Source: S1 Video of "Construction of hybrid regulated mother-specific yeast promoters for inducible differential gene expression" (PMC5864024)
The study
The authors build hybrid promoters for the budding yeast Saccharomyces cerevisiae by joining upstream regulatory regions of the native HO promoter to the core of a synthetic promoter repressed by TetR. They test how these promoters drive a reporter, using flow cytometry and time-lapse microscopy.

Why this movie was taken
It follows single cells of haploid strain Y02569-GPY022, in which the TXC promoter (HO regions URS1 and URS2 plus the TetR-repressible core) is integrated in the genome and drives a fast-degrading GFP. TetR is made constitutively; the inducer anhydrotetracycline (ATc, 200 ng/µl as printed) blocks it. Cells grow at 30°C in glucose medium in a microfluidic chamber, 60x objective. One panel: brightfield with phase contrast (grey) merged with GFP (green, reporter level). Images were taken every 10 min for 10 h after ATc was added; the 61 frames fit this span, but no clock is printed. Scale bar 10 µm.

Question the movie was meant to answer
After inducer is added, does green fluorescence change as the colony grows, and if so in which cells and when in relation to their budding?

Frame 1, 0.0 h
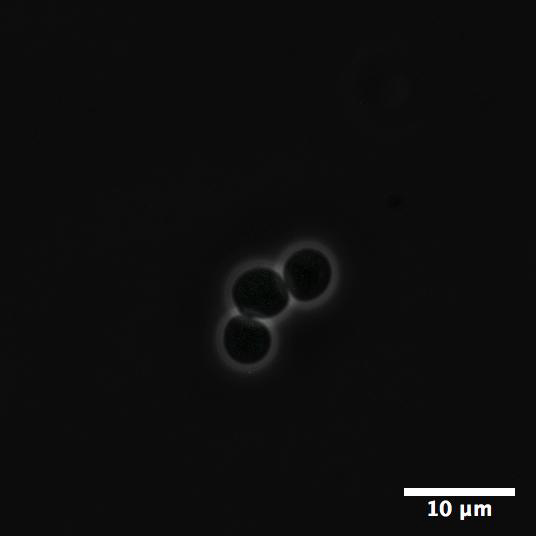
These haploid budding yeast carry a reporter that should need two permissions to fire: relief from TetR at the core promoter, and activation through the HO upstream regions. In native HO, known from other work, Swi5 enters the nucleus as mitosis ends and acts at URS1, recruiting chromatin-opening coactivators. SBF then binds URS2, and transcription fires briefly in late G1, shortly before budding. It fires mainly in mothers, because the repressor Ash1 accumulates in daughter nuclei. Here constitutive TetR adds a block that ATc should lift by entering cells and releasing TetR from its operators. The experiment asks whether the hybrid TXC promoter then simply stays on or keeps HO-like timing and mother bias. Because the GFP is degraded quickly, its level should follow promoter activity, with a lag for translation and maturation, instead of building up over generations.

At the start the promoter appears silent: all three cells show no GFP above background, as expected if TetR is still bound or too little GFP has matured. The cells are rounded, about 4–5 µm across, and touching, with no small buds visible. The slightly larger middle cell may be the mother of one or both neighbours, but one frame cannot show ancestry, or whether each pair has finished separating.

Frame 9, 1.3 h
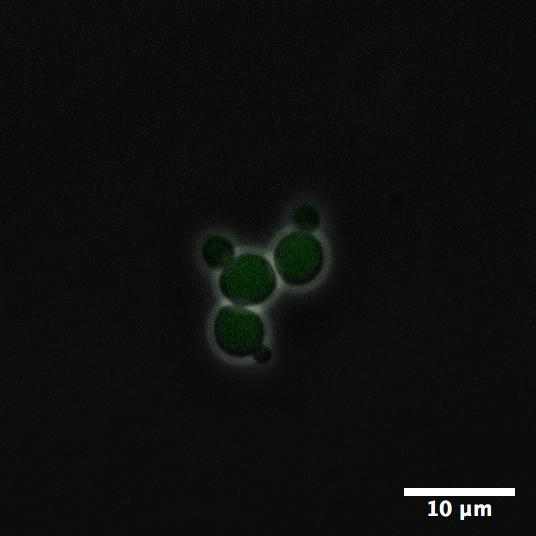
ATc has probably released TetR from the core promoter, and all three founder cells now make GFP. The reporter is faint within the first 10 to 20 minutes, clear in every founder by 0.5 h, and climbs until about 1.2 h, with little further gain by 1.3 h. The middle and upper cells lead and the lower one lags.

The cells also enter a new division cycle: each has a bud by 1.2 h, largest on the middle cell (nearly 3 µm by 1.3 h) and smallest on the lower one. GFP therefore rises before the buds become visible, as expected if SBF fires the promoter in late G1, and the dimmest founder is also the latest to bud. But induction coincided with this G1-to-budding passage, so simple relief from TetR would look much the same; a fall and second rise would separate the two. The buds look dimmer, probably mostly because they are thin, since GFP can usually diffuse through the open neck.

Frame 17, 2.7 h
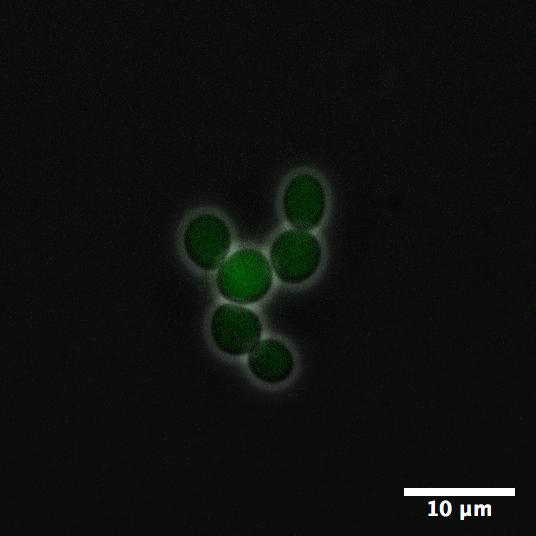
The middle founder now fires the promoter a second time, and its daughter does not. From 1.3 to about 2.2 h the founders spend their biosynthesis mainly on buds, which grow to roughly 4–5 µm long. GFP slips by only about a sixth in the middle and lower founders and stays level in the upper one. A fast-degrading reporter should fall much further if synthesis had stopped, so the promoter is probably weaker at this stage and not fully off. The buds approach their mothers' brightness as they enlarge, which supports thinness and shared cytoplasm as the reason they looked dim.

The middle founder, first to grow a large bud, then brightens by 2.5 h and doubles its GFP by 2.7 h. The sharp difference from its daughter implies that cytokinesis has closed the neck, although the two still touch. No new bud is visible, so the timing fits a mother in G1, with Ash1 probably restraining the daughter. This one-sided rise, more than the small dip before it, argues against simple TetR relief, but one cell could still be a random burst; the other two mothers will test this.

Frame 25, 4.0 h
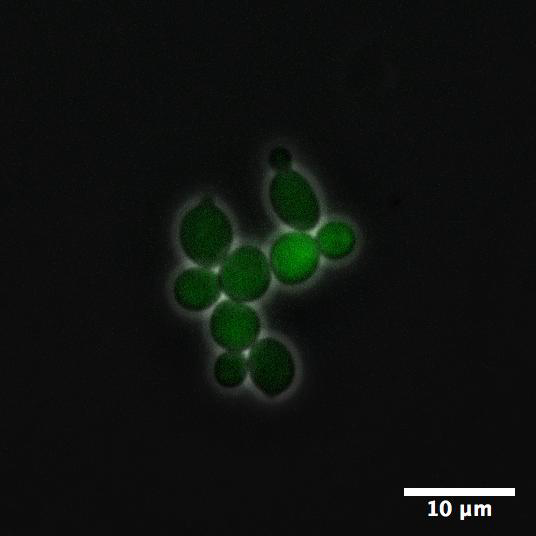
All three mothers have now fired the promoter again in G1, so the middle founder's second rise was no lone burst. The upper founder brightens by 2.8 h and peaks around 3.2–3.5 h, and the lower one rises more modestly by 3.2 h. In each, GFP climbs before or as a new bud emerges, in the same order as before: middle, upper, lower. As the buds grow, GFP falls in the middle founder and begins to ease in the upper, whose bud fills with shared reporter.

The daughters enlarge without a comparable rise. The upper daughter buds by 3.8 h, and the middle founder's daughter has a small bud by 4.0 h; the lower daughter shows only a slight point. Since budding normally follows SBF activation, neither SBF nor TetR relief alone seems enough: the daughters probably lack the earlier Swi5-dependent step, blocked by Ash1. Their persistent faint GFP may be inherited or basal expression. Whether they fire next cycle, as mothers, is the next test.

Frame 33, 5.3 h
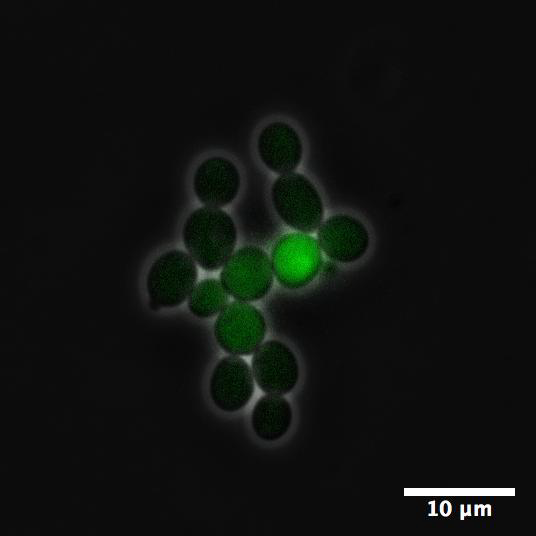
All three founder mothers fire the promoter a third time, in the same order as before, so the pulses recur with each division cycle while ATc is present. The middle founder brightens by 4.5 h, buds by 4.8 h and is fading by 5.2 h. The upper founder dims until about 4.7 h, rises sharply by 5.2 h and shows a tiny bud at 5.3 h. The lower one is only now rising, with no bud visible. About 2 h separates pulses, but their heights differ, so timing seems tighter than output.

Each second daughter stays dim as its mother fires, even though upper mother and bud had been similarly bright at 4.5 h; cytokinesis has probably separated them. The middle founder's second daughter buds by 5.3 h without a pulse, repeating the daughter pattern. Daughter GFP keeps fading, favouring inheritance over strong basal expression. The first daughters now carry large buds but remain dim; their test as mothers is still pending.

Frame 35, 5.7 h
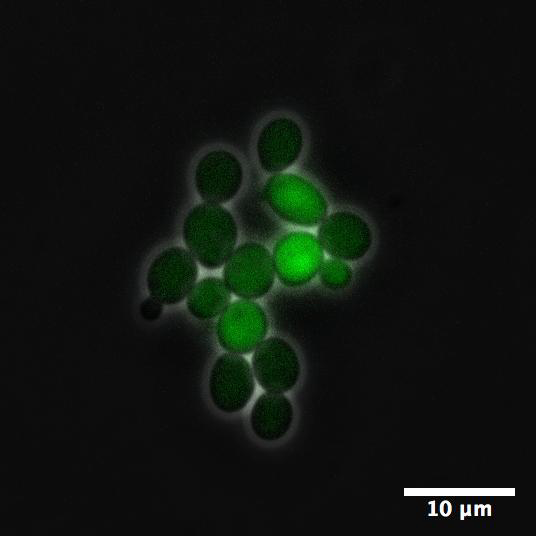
The upper founder's first daughter passes the pending test: having finished its first budding cycle, it now fires the promoter as a mother. It was almost dark at 5.3 h, more than triples its GFP by 5.5 h and is strong by 5.7 h, with no clear bud of its own yet, while its newly formed daughter stays dim. Every cell reads slightly brighter from 5.5 h, a shared imaging step, but this rise is far larger. The contrast implies a closed neck between mother and daughter. The same cell budded by 3.8 h without a pulse, so the silence belongs to its newborn cycle and is not a stable inherited state. This fits Ash1, which at HO leaves Swi5 bound but blocks the coactivators it recruits and is far more concentrated in daughters [PMC7641740], though neither protein is imaged.

The founders continue their third round. The upper one peaks near 5.5 h and then eases as its bud reaches about 2.5–3 µm and fills with shared GFP. The lower one keeps rising, still unbudded, and the middle one fades. The middle and lower founders' first daughters show no comparable pulse yet, so their tests remain open.

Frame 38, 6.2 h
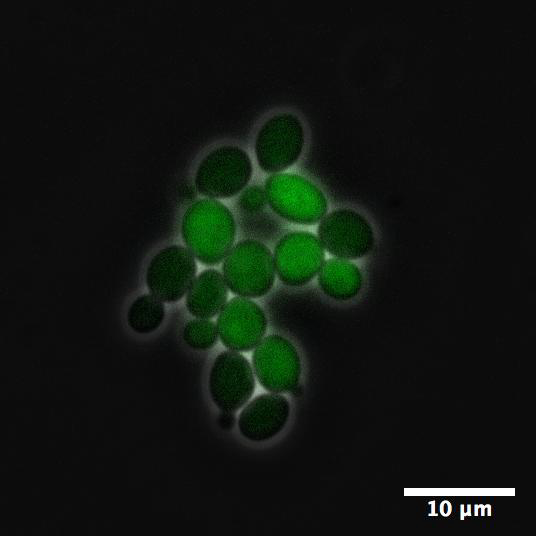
The middle and lower founders' first daughters now pass the pending test: each fires the promoter as it becomes a mother. The middle founder's daughter brightens by 5.8 h and strongly by 6.2 h. The lower one's rises from 6.0 h, with a tiny bud by 6.2 h. Their own newborns stay dim although they still touch, so the necks have probably closed. All three first daughters thus budded silently and fired in their next cycle, which fits Ash1 restraint wearing off after one cycle.

The lower founder's second daughter buds by about 6.0 h without a pulse, so newborn silence again does not block budding itself. The upper founder's first daughter follows its rise with a bud, faint at 5.8 h.

The upper and lower founders fade as their buds enlarge, and the upper pair nearly equalises, consistent with decay plus sharing through an open neck. The middle founder brightens by about a third between 5.8 and 6.2 h while its third daughter dims slightly, so the two have probably separated and a fourth pulse has begun, modestly, about 1.8 h after the third.

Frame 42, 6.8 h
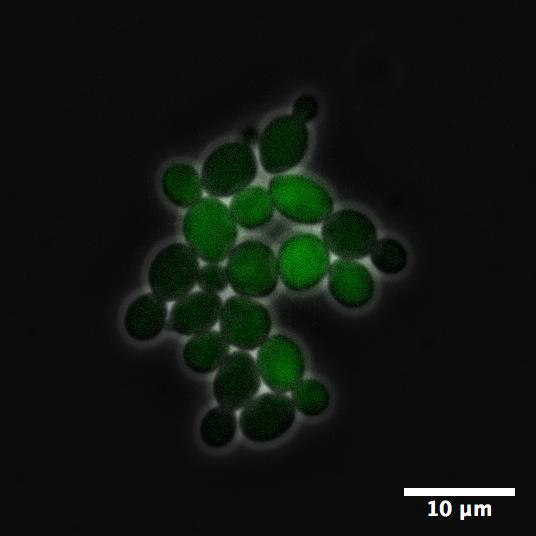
The promoter enters a fourth round in the founders, with very unequal output. The upper founder dims until about 6.5 h, then brightens again by 6.8 h while its third daughter keeps fading, so their neck has probably closed. The middle founder's fourth pulse is real but small: it tops out near 6.3 h about a third above its starting level, well below its third peak, and then fades as a new bud, probably its own, appears beside it at 6.5 h. Pulse and bud thus keep their order even when output is low. In both founders this round begins about 1.8 h after the last. The lower founder only decays, still late.

The newborn rule reaches the next generation. The upper founder's second daughter and its first daughter's newborn bud by about 6.3 h, and the middle founder's first daughter's newborn by 6.8 h, all without a pulse. Ash1-like restraint is thus probably renewed at each birth.

The three first daughters ease as their growing buds fill with shared GFP, the lower one peaking last.

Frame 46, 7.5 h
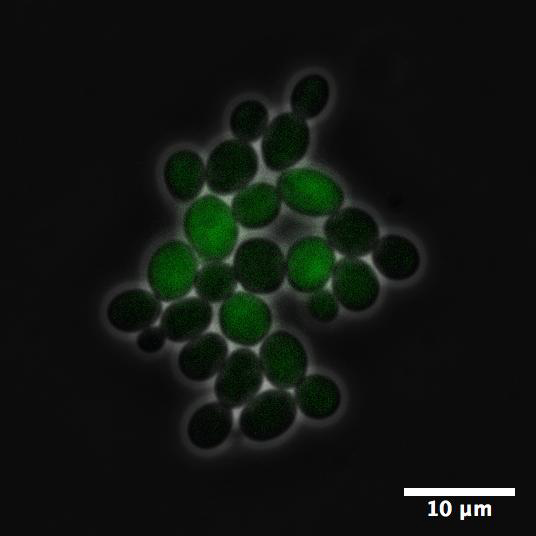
The promoter switches on again in several experienced mothers. The upper and middle founders' first daughters begin second pulses: after dimming until about 7.2–7.3 h, both brighten by 7.5 h while their latest daughters keep fading, so the necks have probably closed. The lower founder enters its fourth round, rising from 7.3 h beside a dim third daughter, about 2.2 h after its third. The founders' cycles therefore differ in length, and each promoter appears to follow its own cell's clock.

The middle founder's second daughter passes the mother test: it budded silently at 5.3 h, rises from 7.3 h and is strong by 7.5 h. The upper and lower founders' second daughters, which budded later, still await theirs.

The upper founder buds at about 7.2–7.3 h, after its rise, then fades. The middle founder darkens as its presumed bud grows, so being a mother permits firing without guaranteeing strong output. A new dark bud, probably on the middle founder's third daughter, again shows newborns budding without a pulse.

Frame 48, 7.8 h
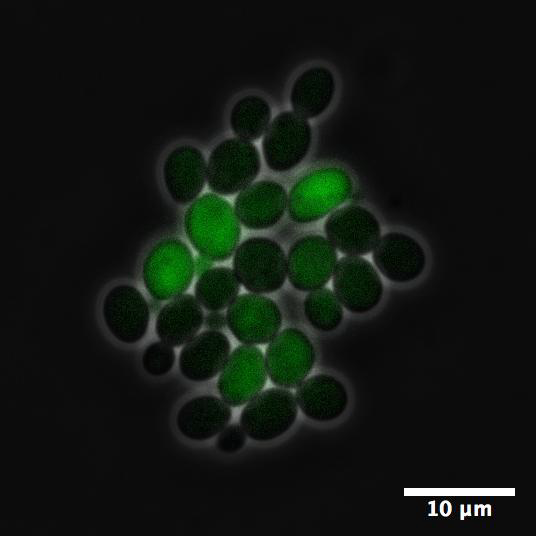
The promoter now fires in the last lagging branch, the lower founder's family. Two of its cells, probably the first daughter on a second pulse and the second daughter on its first, brighten together: one goes from nearly dark at 7.5 h to clear by 7.8 h, the other from dim to moderate. If I have the lineage right, the second daughter passes the mother test after budding silently near 6.0 h. The upper founder's second daughter still shows no rise.

The upper and middle founders' first daughters and the middle founder's second daughter keep brightening to 7.7–7.8 h. A faint fluorescent patch between the latter two by 7.8 h is probably a new bud, again after the rise. The lower founder has already eased, with a tiny, faint probable bud beside it. The upper founder fades as its bud grows, consistent with decay and sharing through an open neck.

In the lower family, a new bud appears by 7.7 h between two dark cells, so budding again proceeds without a pulse, though its parent is uncertain.

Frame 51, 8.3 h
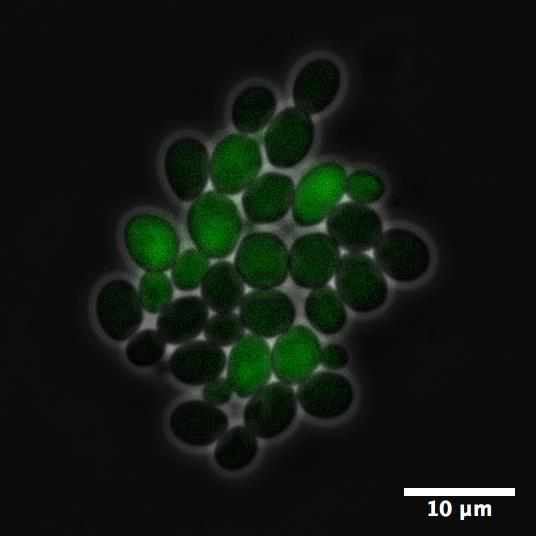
Most of the cells that were firing now commit to division, and each buds after its pulse. The three leading mothers (the upper and middle founders' first daughters and the middle founder's second daughter) peak and begin to ease. The fluorescent patch between the latter two grows into a real bud, probably on the middle founder's first daughter, and by 8.0 h the other two leaders have buds as well. All three buds fill with GFP, presumably through open necks. The two bright lower-family cells follow, with small, dimmer buds by 8.2–8.3 h, while the lower founder fades as its own dim bud enlarges.

The promoter also starts two new rises. The middle founder brightens moderately by 8.2–8.3 h while its presumed daughter stays dark, so its weak last round was not permanent shutdown. At the colony's upper edge, the first newborn of the middle founder's first daughter brightens clearly by 8.2 h. It budded silently by 6.8 h, so a granddaughter of a founder now passes the mother test too.

Two other buds, on dark parents, keep growing without a pulse, so growth and budding alone do not fire the promoter.

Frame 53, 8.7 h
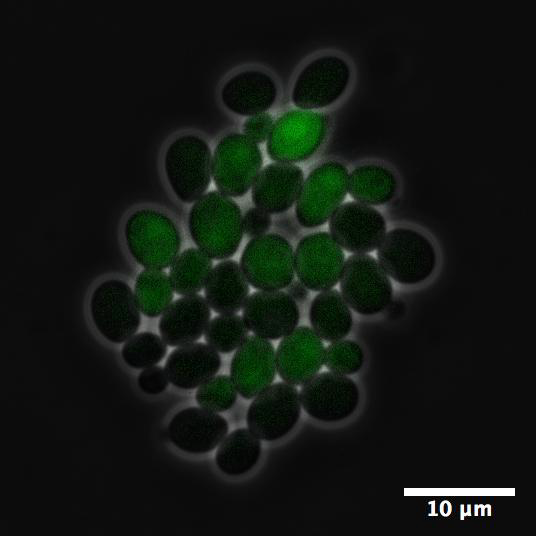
The promoter starts a new, fast pulse near the colony's upper edge, in the first newborn of the upper founder's first daughter. This cell is dim at 8.3 h, clear by 8.5 h and the brightest in the colony by 8.7 h, with no certain bud of its own. It budded silently by about 6.3 h and now fires as a mother, the second founder's granddaughter to do so. Its dark partner, probably the daughter from that silent cycle, does not rise, so their neck has probably closed. The upper founder's second daughter, which budded at the same time, is still dark, so passing into motherhood does not ensure a prompt pulse.

The neighbouring granddaughter that fired earlier eases, and a faintly fluorescent bud, most likely its own, emerges by 8.5 h, again after the pulse. The three leaders and the two lower-family cells also fade as their buds enlarge, as degradation and sharing would predict. Beside the middle founder, the upper founder starts a modest fifth rise.

Small dark buds appear at the right and lower-left edges, probably on the upper and lower founders' third daughters, which have not pulsed. Two more emerge centrally, but their parents are unclear.

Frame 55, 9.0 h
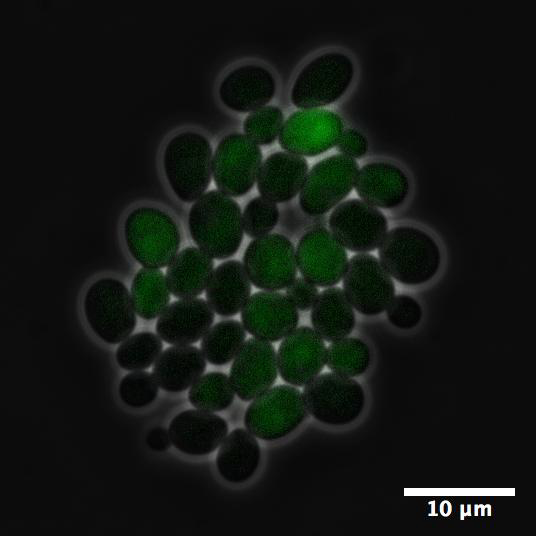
The promoter fires in two more cells, and both are mothers. The one in the colony's centre is the lower founder, entering its fifth round about 1.5 h after its fourth began to rise strongly. The one near the lower edge is the first newborn of the lower founder's first daughter, which probably budded silently near 7.7 h. Both are still dark at 8.8 h and clearly fluorescent by 9.0 h, with no certain bud of their own. Because GFP must be translated and mature, their promoters probably opened earlier. The dark cells touching the lower one do not rise with it, so neither ATc exposure nor position explains who fires. All three founder lines now contain a granddaughter that budded silently and then fired.

The bright upper cell completes the pulse-then-bud sequence: a faint bud appears by 8.8 h, and by 9.0 h it is about 2.5 µm and carries some GFP, while its mother starts to ease. The upper and lower mother-bud pairs keep fading, as decay and sharing predict. A central bud also gains faint GFP, so its parent is probably one of the fluorescent cells above it.

Dark parents at the right and lower-left edges keep enlarging dark buds, and another emerges at the lower left by 8.8 h, again without a pulse.

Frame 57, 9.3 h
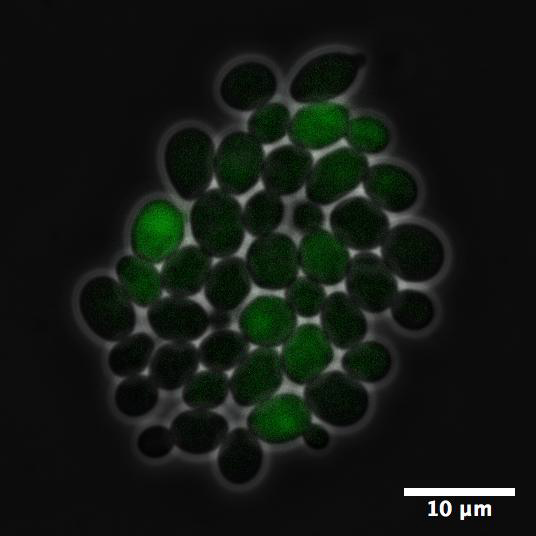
The promoter fires again where mothers and daughters have just separated. At the left edge, the middle founder's second daughter and its bud, almost equally bright at 9.0 h, diverge: the mother doubles its GFP by 9.3 h, its second pulse, while the smaller partner fades. Since they began with similar GFP, new synthesis in one cell explains the split better than inheritance, and a closed neck probably keeps it there. The lower founder's first daughter also brightens modestly as its former bud dims and moves away, starting a third pulse.

The bright lower-edge cell completes the pulse-then-bud order, with a tiny bud by 9.2 h that reaches about 2.3 µm by 9.3 h. The upper mother fades as its bud fills to about two-thirds of its own brightness, supporting shared GFP plus degradation. Its dark partner, probably its previous daughter, puts out a tiny bud by 9.3 h without a pulse, again showing silent newborn budding. The lower founder gains a little more.

One cell seems to break the mother rule. The middle founder's third daughter, which probably budded near 7.0 h, stays dark and now appears to bud again, although the parent of this bud is hard to settle in the crowd.

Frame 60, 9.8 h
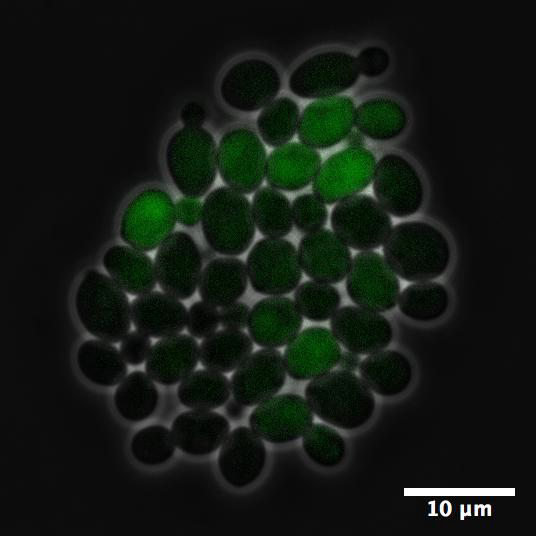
The promoter starts new pulses in several upper cells, still out of step with one another. The upper founder's first daughter brightens by 9.5 h and strongly by 9.7 h, its third pulse, while its dim partner, probably its last daughter, fades beside it. A faint bud appears next to it by 9.8 h, probably its own. The cell to its left, its own second daughter, rises from nearly dark at 9.7 h to clear at 9.8 h, the first pulse that cell has made. The next one along, a granddaughter of the middle founder, climbs more gradually towards a second pulse, and the upper founder's third daughter, on the right, brightens after a silent first bud. Pulses thus still recur almost 10 h into ATc, and neighbours sharing the inducer differ in timing.

The left-edge mother buds after its pulse, by 9.5 h, and its bud fills with GFP by 9.8 h. The lower-edge mother fades as its bud enlarges and gains GFP, consistent with decay plus sharing. At the upper edge, two dark cells, both in their newborn cycle, extend dark buds, so budding again proceeds without a strong pulse.

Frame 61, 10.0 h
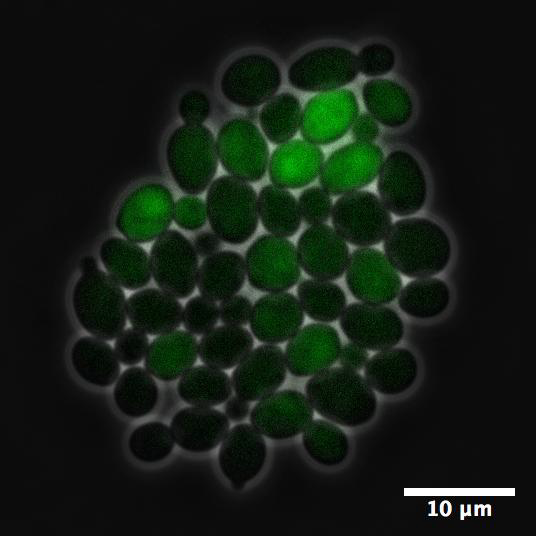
The promoter is still pulsing cell by cell at the end of the 10 h. Two upper cells that were rising at 9.8 h nearly double to strong GFP, neither with a certain bud. The upper one, the upper founder's first granddaughter on its second pulse, far outshines its right-hand partner, probably its latest daughter, which moves away without a comparable rise, so synthesis after neck closure explains the split better than shared inheritance. Their neighbour, the upper founder's first daughter, stays bright as the faintly fluorescent bud beside it grows to about 2.5 µm. Every cell reads slightly brighter in this last frame, but the new rises in the middle founder, its sixth, and in the lower founder's third daughter are much larger.

Newborn-cycle cells at the left and lower edges extend tiny dark buds, again without a pulse.

Across the movie, ATc exposure therefore permits firing, while the cell cycle and mother identity largely decide it: GFP usually rises before budding in experienced mothers, and newborns bud silently. Two former daughters, the upper founder's second and the middle founder's third, never pulse after their first bud, so motherhood is not sufficient. The pattern fits HO-like control by Swi5, SBF and Ash1, though none is imaged.

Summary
In this strain TetR blocks the TXC core, and ATc probably lifts that block. The HO regions then seem to decide which cell fires and when; Swi5, SBF and Ash1 are the likely agents, known from native HO but not imaged here. At 0 h the three founders are dark. All make GFP by 0.5 h and bud by about 1.2 h. GFP then levels off or dips slightly, and each founder fires again between 2.5 and 3.5 h, a third time from 4.2–5.2 h and then about every 1.5–2.2 h, while their newest daughters stay dim. All three first daughters bud without a pulse, then fire at 5.5–6.2 h once they have become mothers. By 7.5–7.8 h their own second pulses begin, and two of the founders' second daughters join; from 8.2 to 9.0 h a granddaughter in each founder line does the same. GFP fades as buds grow, as degradation and sharing through an open neck predict. The colony reaches about 50 cells and buds by 10 h, with asynchronous pulses continuing.

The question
Yes: GFP changes in repeated pulses instead of rising steadily. It usually rises in mothers after separation from the last daughter and before or as the next bud emerges, then fades as that bud grows. Newborn daughters bud without a pulse. Eleven former daughters then fire, about 1.2–2.2 h after their first bud appeared. Two do not: the upper founder's second daughter and the middle founder's third stay dark for about 3 h or more after their first bud, to the end. The lineage can be followed throughout, although in the crowded centre the parents of some late buds are only probable. The movie cannot establish that ATc is required, because no untreated colony is shown, or identify the regulators. Division is inferred from GFP differences. Small brightness steps shared by all cells at 5.5 and 10.0 h are imaging effects.

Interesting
1. Pulse height varies more than occurrence. The middle founder's fourth pulse (5.8–6.3 h) added only about a third to its GFP, yet its timing and the bud that followed were ordinary, and it fired again by 8.2 h; two former daughters did not fire at all. This could reflect chance failure of promoter opening or variable Swi5 input. I am fairly sure of the variation, not its cause. Imaging Swi5 with a second, identical reporter would separate shared input from local promoter noise.

2. All three founders fired first time, although one or two might have been recent daughters. That first rise was slower than later ones, taking over an hour, and reached only about a quarter to a half of the second peaks. It may be general relief from TetR more than an HO-like pulse, or all three may have been mothers. Confidence is low. Adding ATc to cells of known pedigree and cycle stage would test it.

3. Silent newborns enlarge before budding and bud later than their mothers: the middle founder's daughter has a small bud only at 4.0 h, against 2.8 h for its mother. This probably reflects the known longer daughter G1, to which Ash1 and Ace2 contribute by lowering CLN3 and raising the size needed for Start [PMC2756959]. Ash1 could therefore cause both delay and silence, but the movie shows only that they go together. Deleting ASH1, with and without ACE2, and measuring both firing and budding delay would show whether they separate.

